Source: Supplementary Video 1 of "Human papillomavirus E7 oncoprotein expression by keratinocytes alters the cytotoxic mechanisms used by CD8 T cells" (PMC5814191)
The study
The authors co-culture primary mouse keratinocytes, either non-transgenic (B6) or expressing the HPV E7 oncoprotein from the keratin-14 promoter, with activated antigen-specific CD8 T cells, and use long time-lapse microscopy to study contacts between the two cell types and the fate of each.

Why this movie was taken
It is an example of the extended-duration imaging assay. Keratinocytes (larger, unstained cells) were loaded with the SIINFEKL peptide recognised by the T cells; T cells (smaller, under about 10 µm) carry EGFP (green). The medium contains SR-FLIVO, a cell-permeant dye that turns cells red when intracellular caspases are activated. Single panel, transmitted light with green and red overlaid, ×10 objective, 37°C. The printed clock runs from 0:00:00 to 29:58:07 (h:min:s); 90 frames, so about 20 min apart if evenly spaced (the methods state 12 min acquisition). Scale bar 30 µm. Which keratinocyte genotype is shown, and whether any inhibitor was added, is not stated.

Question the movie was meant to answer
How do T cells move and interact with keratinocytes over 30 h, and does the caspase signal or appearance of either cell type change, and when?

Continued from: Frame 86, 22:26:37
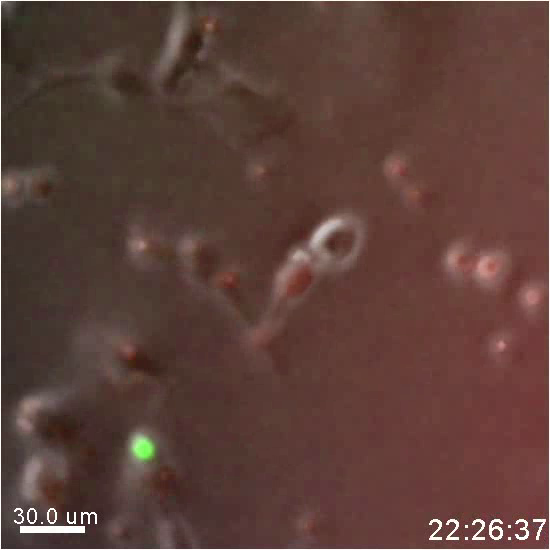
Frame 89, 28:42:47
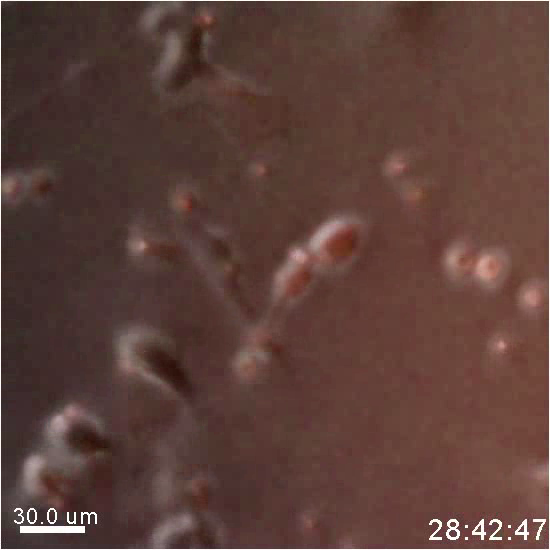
The round refractile keratinocyte now becomes caspase-positive, after more than ten hours beside its SR-FLIVO-positive neighbour without clear signal. Its interior is still pale or dark at 26:12 but filled with signal at 28:42, and its outline becomes more oval. The small refractile body between the two also turns weakly positive. This cell belongs to the group the first T cell probed in the opening hours, so delayed killing is possible. It had also withdrawn and rounded, so loss of adhesion may have favoured apoptosis, and dye uptake through injury remains possible. Neither marked cell visibly fragments.

The EGFP-positive T cell advances toward the chain, moving about 37 and then 16 µm, and at 26:12 is round and bright some 35 µm from the chain's end and 90 µm from that keratinocyte. By 28:42 it is gone. A pale body of similar size, with weak SR-FLIVO signal and almost no EGFP, now sits at the chain's end, about 20 µm further along that path. It is most simply the same T cell, dying and having lost its EGFP, though an unrelated body is possible. In earlier work with this assay, T cells were often lost along with their targets (PMC4011687). The 2.5-hour gap hides whether it touched the keratinocyte first.

The low-contrast keratinocyte stops travelling, thickens and elongates without clear caspase signal, so death remains selective.

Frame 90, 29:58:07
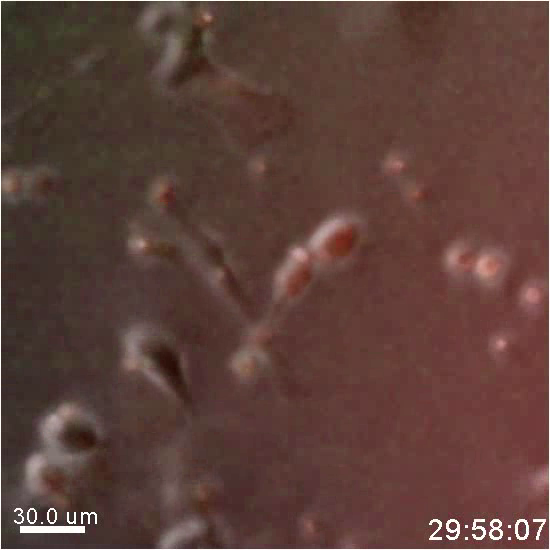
Death and survival sit side by side at the end: the two caspase-positive keratinocytes stay marked but intact, while their unmarked neighbours keep remodelling. Both marked cells hold their position and smooth margins, and the recently converted cell's signal rises further over another 75 minutes without visible fragmentation. Early or stalled apoptosis and dye uptake through injury remain unresolved.

The spindle-shaped cell sharpens, and the marked bead at its far tip moves about 10 µm outward, probably carried by extension. The formerly low-contrast keratinocyte tapers into a teardrop but barely travels, and another near the field's lower edge draws in its tapered end and rounds up without clear SR-FLIVO signal. The flat sheet of the keratinocyte at the upper edge is unchanged.

No intact EGFP-positive T cell is visible. The pale chain-end body stays put, favouring a dying T cell or other lodged cell, but the uneven background prevents reading its faint EGFP. No T cell was in contact when the first keratinocyte converted, and the second converted between frames. Both belong to the group that the first T cell probed for nearly five hours, so the movie fits delayed killing without proving it.

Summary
Activated CD8 T cells crawl by polarised actin flow, and antigen recognition should hold them at targets and direct killing. Here an EGFP-positive T cell reached a group of attached keratinocytes by 0:13 and stayed in contact with the group for nearly five hours, moving among its cells; one was still tethered to it at 4:54. It then rounded up, drifted from about 6:27 to 7:35 and lodged nearby. Its EGFP fell by about a third between 9:50 and 10:30, and it was gone by 10:44, detached or dead. The keratinocytes meanwhile remodelled: the lower one, probably the tethered cell, elongated by 9:36; its upper neighbour became a spindle by 12:45, lost its end adhesion, and was round by 16:23. The lower cell became SR-FLIVO-positive between 15:15 and 15:29. EGFP-positive T cells returned from 16:37, and one approached the chain by 26:12. The round keratinocyte became SR-FLIVO-positive between 26:12 and 28:42, when a pale body, probably that T cell dying, lay at the chain's end. At 29:58 both marked cells were intact, while nearby keratinocytes stayed unmarked and kept changing shape.

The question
The movie answers much of it. T-cell behaviour is clear: arrival and long local probing (0:13–4:54), rounding and probable drift (5:07–7:35), loss by 10:44, then later visits (16:37–26:12). No stable synapse is resolved. Caspase signal appears in one keratinocyte at 15:15–15:29 and in another at 26:12–28:42. The first came about 10.5 hours after its probable last tether and over four hours after any T cell was in view; the second fell in a 2.5-hour sampling gap. Such delays match earlier work with this kind of co-culture, where peptide-loaded keratinocytes died on average at 21 h after prolonged attachment, with 5–7% dying without T cells (PMC4011687). Delayed contact-dependent killing is therefore the leading reading, but one movie cannot exclude baseline death. No intact T cell clearly gained caspase signal. One movie of unstated genotype cannot compare E7 with control.

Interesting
First, contact and caspase signal are separated by about ten hours. In T-cell killing of fibroblast targets the lag was about 1.8 h (PMC8410835), so keratinocytes may resist, or sum several sublethal hits. The order is clear; the lower cell's identity back to the tether is probable, and causation is not shown. Calcium reporters in targets, frequent imaging and peptide-free controls would test it.

Second, the middle keratinocyte keeps SR-FLIVO signal for over 14 hours without fragmenting. SR-FLIVO is itself a labelled caspase inhibitor (PMC5312913) and dyes of this class bind active caspases covalently (PMC3399409), so the label can outlast activity and might itself slow execution. Stalled apoptosis, survival of a sublethal pulse and injury remain possible. A reversible caspase-3 reporter, a membrane-integrity dye and a lower dye dose would separate these.

Third, two T cells end badly or ambiguously near these targets: one rounds, drifts, fades and vanishes, and another gives way to a pale body beside the marked chain. Activation-induced death, damage during killing or simple detachment could explain this. I am moderately confident for the second and less so for the first. A T-cell viability dye, tracer beads to measure flow and peptide-free keratinocytes would test it.

